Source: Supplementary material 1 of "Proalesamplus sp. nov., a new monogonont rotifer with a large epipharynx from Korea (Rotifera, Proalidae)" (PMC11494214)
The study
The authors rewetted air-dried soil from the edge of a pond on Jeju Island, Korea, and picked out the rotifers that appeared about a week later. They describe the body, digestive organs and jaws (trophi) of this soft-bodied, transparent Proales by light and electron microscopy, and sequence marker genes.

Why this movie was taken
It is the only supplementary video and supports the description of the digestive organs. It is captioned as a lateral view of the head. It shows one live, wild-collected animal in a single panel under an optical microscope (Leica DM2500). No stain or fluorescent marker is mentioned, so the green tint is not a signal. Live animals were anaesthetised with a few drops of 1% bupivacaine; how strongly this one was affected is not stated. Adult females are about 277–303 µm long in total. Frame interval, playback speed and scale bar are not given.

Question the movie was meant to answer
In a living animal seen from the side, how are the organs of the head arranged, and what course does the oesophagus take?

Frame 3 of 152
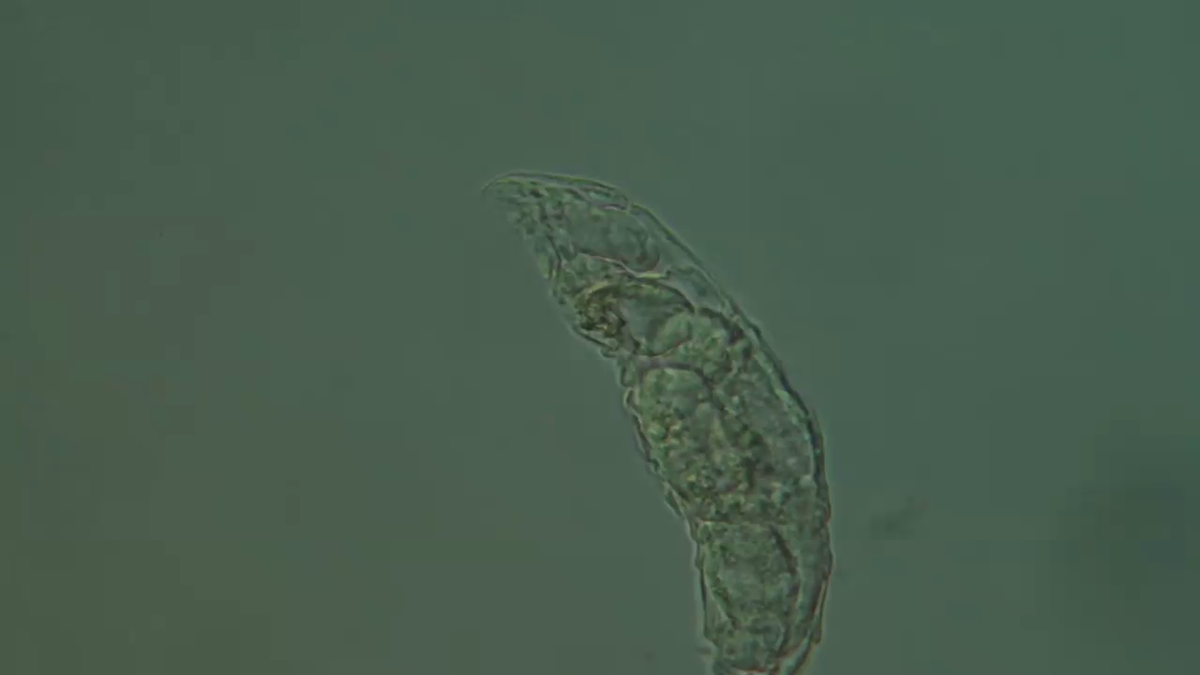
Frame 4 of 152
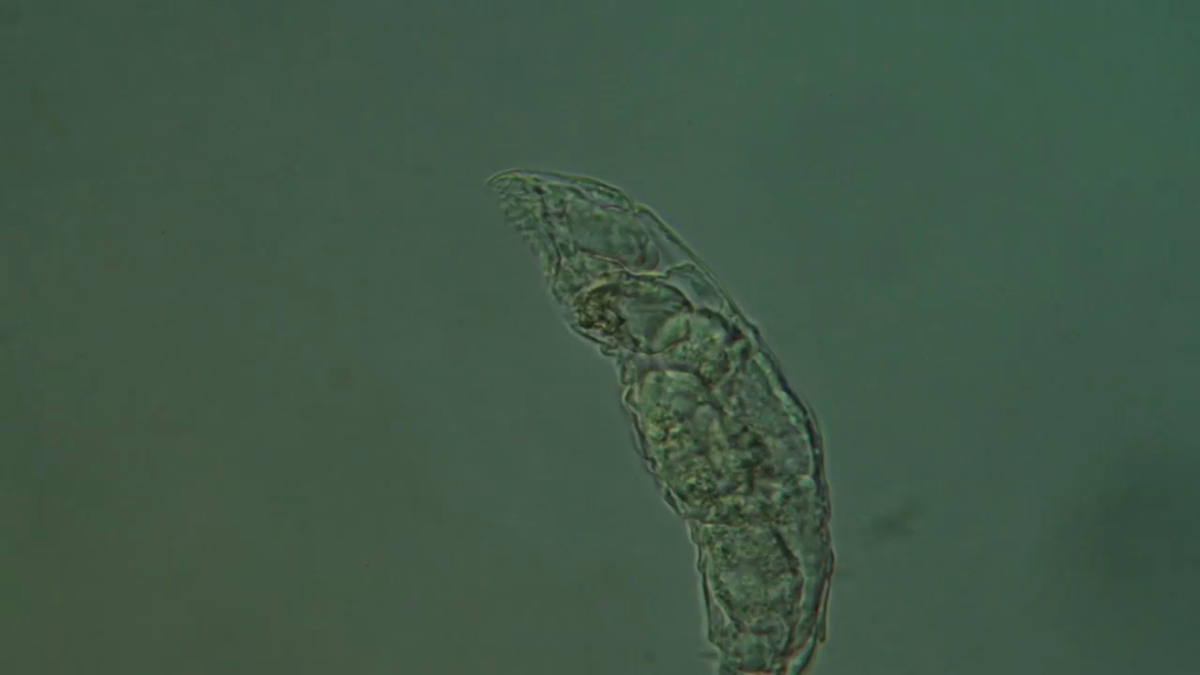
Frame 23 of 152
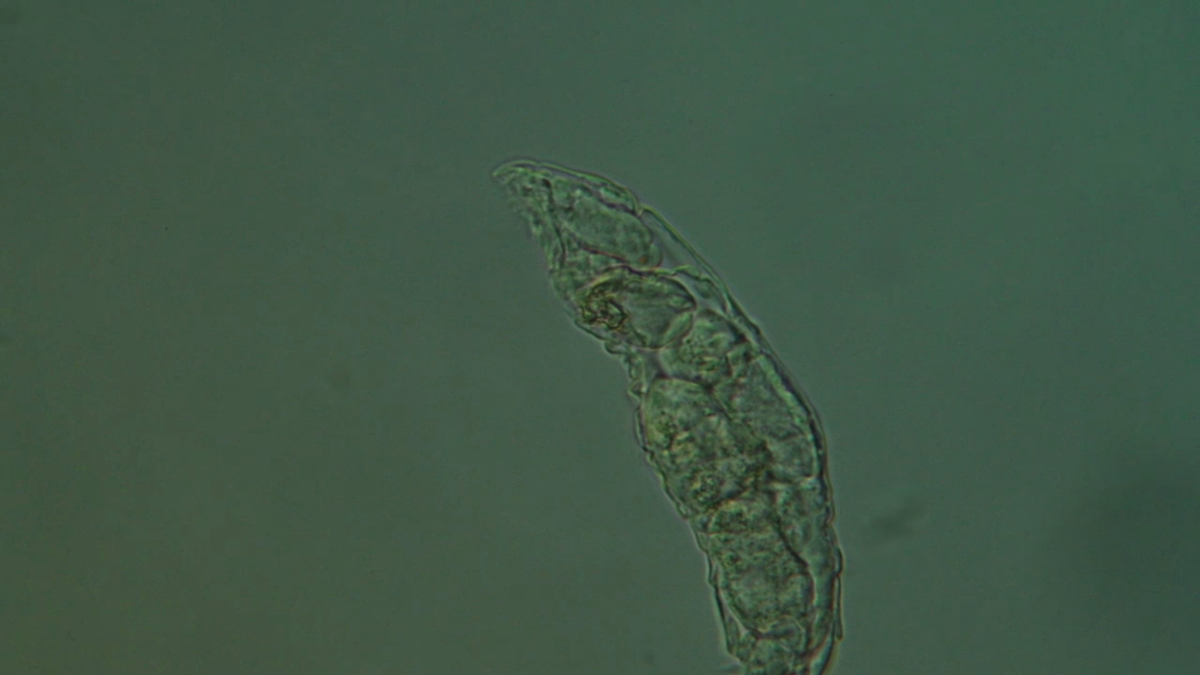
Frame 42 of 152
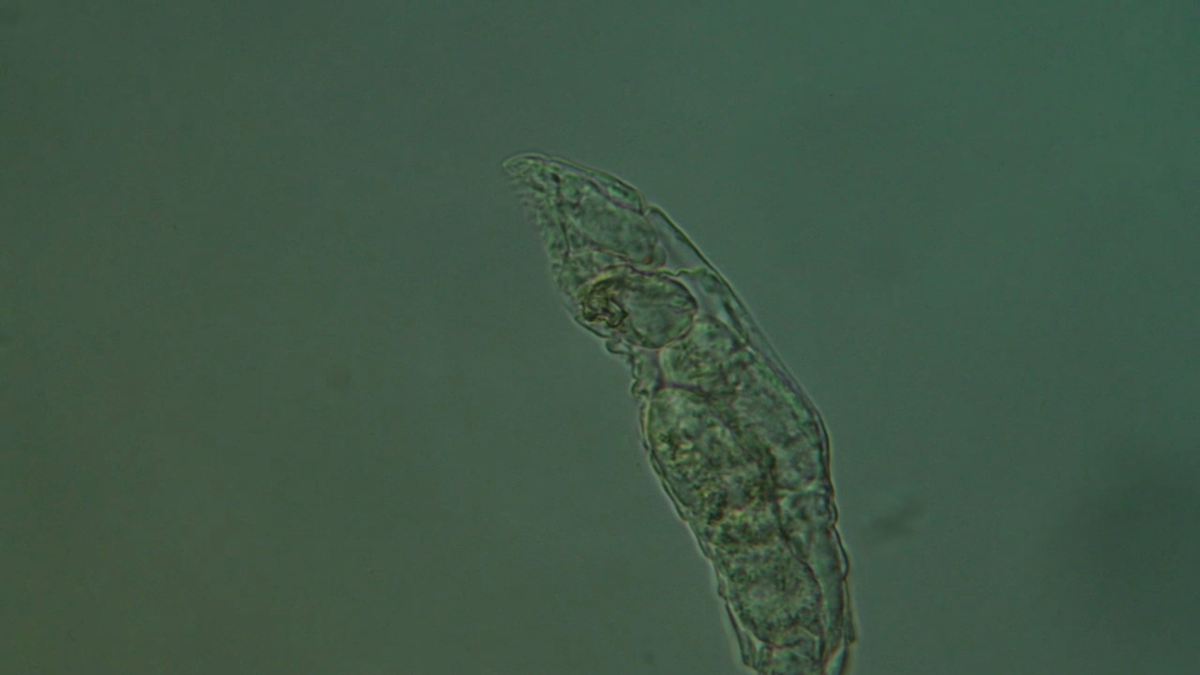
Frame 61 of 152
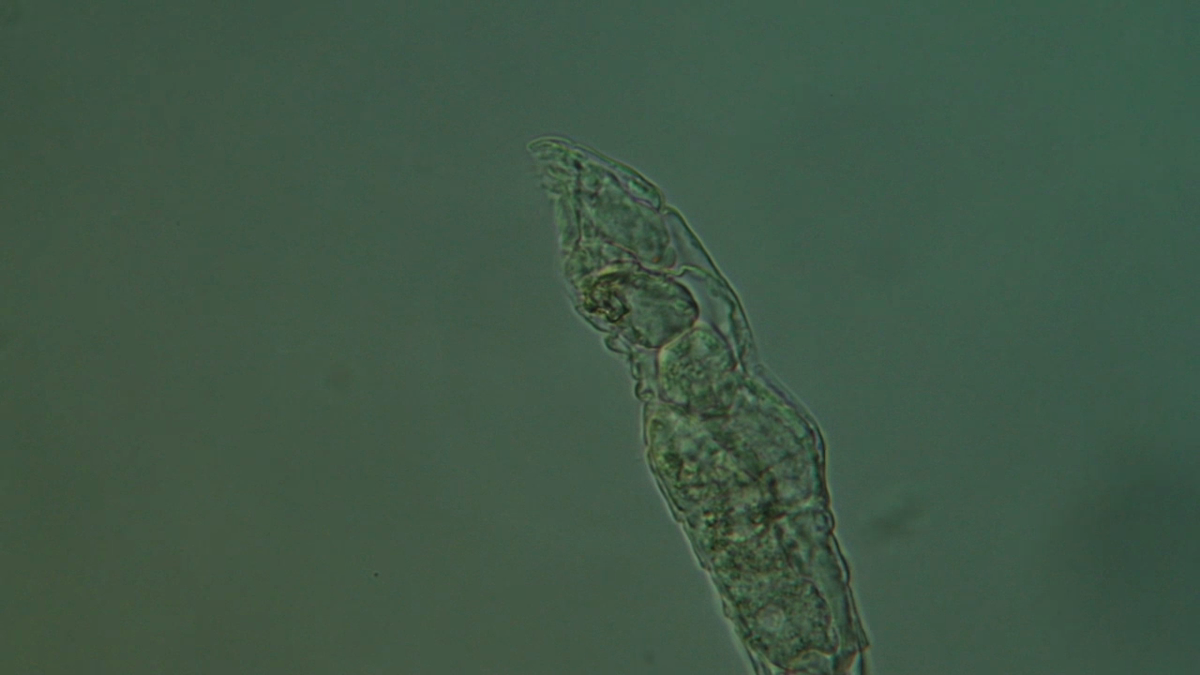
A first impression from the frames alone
The probable oesophagus stays active while the jaws and body wall are almost still. Frames: the outline of the arched tube differs between sampled frames, including one-frame steps (119–122, 150–152). The adjoining mastax wall and first rounded body hold theirs, and the probable trophi make no clear stroke. Knowledge: the rotifer oesophagus is often ciliated, and jaws, body wall and gut wall use muscle. Inference: foregut transport probably runs on its own ciliary drive, independent of chewing, and may be spared by the anaesthetic. A fast wall contraction is the alternative. Foregut activity uncoupled from chewing is not mentioned in the background.

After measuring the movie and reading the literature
Rotifer gullet ripples while its jaws stay still
In one filmed rotifer, the thin tube arching over the jaws ripples regularly, apparently towards the stomach and probably driven by cilia, while the jaws make no detectable chewing stroke.

This is one animal in one movie. The cause of the movement, its true frequency and direction, food transport and any sparing by the anaesthetic could not be tested: there is no stain, known frame interval, tracer or record before the drug.

The video shows the head of a living Proales amplus from the side. A thin tube leaves the junction of brain and mastax, arches over the mastax and runs down the dorsal side. The authors place the oesophagus on this course and cite this video for it.

The movement is real. Every sixth frame is a repeat and the light changes near the start and after frame 119. With repeats removed and frames registered to the mastax, fast change is concentrated in the tube and on the ventral head surface. The arch changes four to six times as much as the mastax in 4 of 4 windows. It is rhythmic, 0.27-0.34 cycle per unique frame, and 91 of 101 frame steps run apparently towards the stomach. The dorsal limb is less clear: its direction is inconsistent and it is not locked to the arch.

The jaws make no detectable stroke. In frames 68-119 an added half-pixel oscillation or a single one-pixel stroke stands out clearly, and nothing in jaws or mastax rises above chance in step with the wave. Sensitivity is lower in 41-66, when the head moves. 'Body wall almost still' is too strong: the animal slowly bends and forms a waist. The oesophagus is also not the only active part; the ventral head surface flickers.

The best explanation is ciliary, at about 0.7. The strand bends sideways with both edges together. Synthetic tests show this excludes a pure moving squeeze, but not bending combined with squeezing, so wall muscle remains possible. A flame bulb beside the tube is a smaller possibility.

'Independent of chewing' holds narrowly: in this clip the wave runs with no chewing detected. 'Spared by the anaesthetic' is untested; slow body movements persist, so paralysis is incomplete.

The passages read in the paper give anatomy and nothing about motion. Ten searches found no open paper measuring it. A study of Epiphanes used the same drug, and one of a micrognathozoan describes mouth and pharyngeal cilia. A ciliated oesophagus is textbook rotifer biology, recalled rather than verified here. What is new is a measured example in one animal, of modest interest. High-speed imaging before and after the drug, with tracer particles, would settle the rest.

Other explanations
1. Muscle action in the tube wall: about 0.17. For: the outline itself moves; a mixed bend-and-squeeze passes the edge test. Against: a pure squeeze is excluded; the rhythm lasts throughout. No muscle stain.
2. A flame bulb (protonephridium) lying against the oesophagus: about 0.08. For: flame bulbs flicker with travelling waves, and arch and dorsal limb are not phase-locked, so there may be two movers. Against: the active zone follows the whole long path the paper calls oesophagus.
3. Passive shaking by jaws, corona or body: about 0.03. Against: nothing in step with the wave in jaws, mastax, corona or brain; jaw strokes of 0.5 px would have been detected in 68-119.
4. Artefact (repeated frames, compression, exposure, focus, drift): about 0.02. Against: present in constant-light windows after registration with quiet neighbours. A small reverse index on the mastax wall in 11-39 shows residual registration error, of the opposite sign.

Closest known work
Nearest opened: PMC11494214 (source), same tube and course, no motion reported. What is left as new: a measured rhythmic undulation of that tube, without detectable chewing, in one animal of this species.
PMC6686465 (opened, keyword passages): monogonont Epiphanes senta relaxed with 1% bupivacaine plus 10% ethanol, some live animals photographed under bupivacaine; same drug, no oesophageal activity in the passages read.
PMC5098970 (opened, keyword passages): Micrognathozoa, close relatives; mouth cilia probably for food uptake, and a pharyngeal ciliary tuft, with similarly placed sensory cilia in rotifers; no beating measured in the passages read.
PMC4333266 (opened, keyword passages): Limnognathia musculature; no oesophageal beating seen.
PMC6700057 (opened, keyword passages): Synchaeta oesophagus shape; morphology only.
PMC6600480 (opened, keyword passages): mastax contraction frequency in bdelloids; no oesophagus in the passages read.
PMC11245788 (opened): no match for oesophagus or mastax. PMC3713350 and PMC13403294 (opened, keyword passages): coronal or male-duct cilia.
That rotifer oesophagi can be ciliated and that cilia often outlast muscle under narcotics is recalled knowledge, not verified in an opened paper; ten searches found no open paper measuring either.

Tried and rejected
Lateral-centroid kymograph: too noisy at the bend; the intensity kymograph was used. A five-frame moving-average filter pushes a false 0.28 peak into mastax and rounded-body spectra, so spectra were repeated on detrended data. Colour and SD panels in a check used the wrong sub-pixel shift sign (up to 1 px) and were used for appearance only. The edge test was first read as favouring cilia over any squeeze; its synthetic control showed it excludes only a pure squeeze, so the ciliary probability was lowered from 0.75 to 0.7. Phase-locked R2 for the arch is partly circular and not used as evidence. Absolute frequency and speed not given because frame interval and scale are missing.

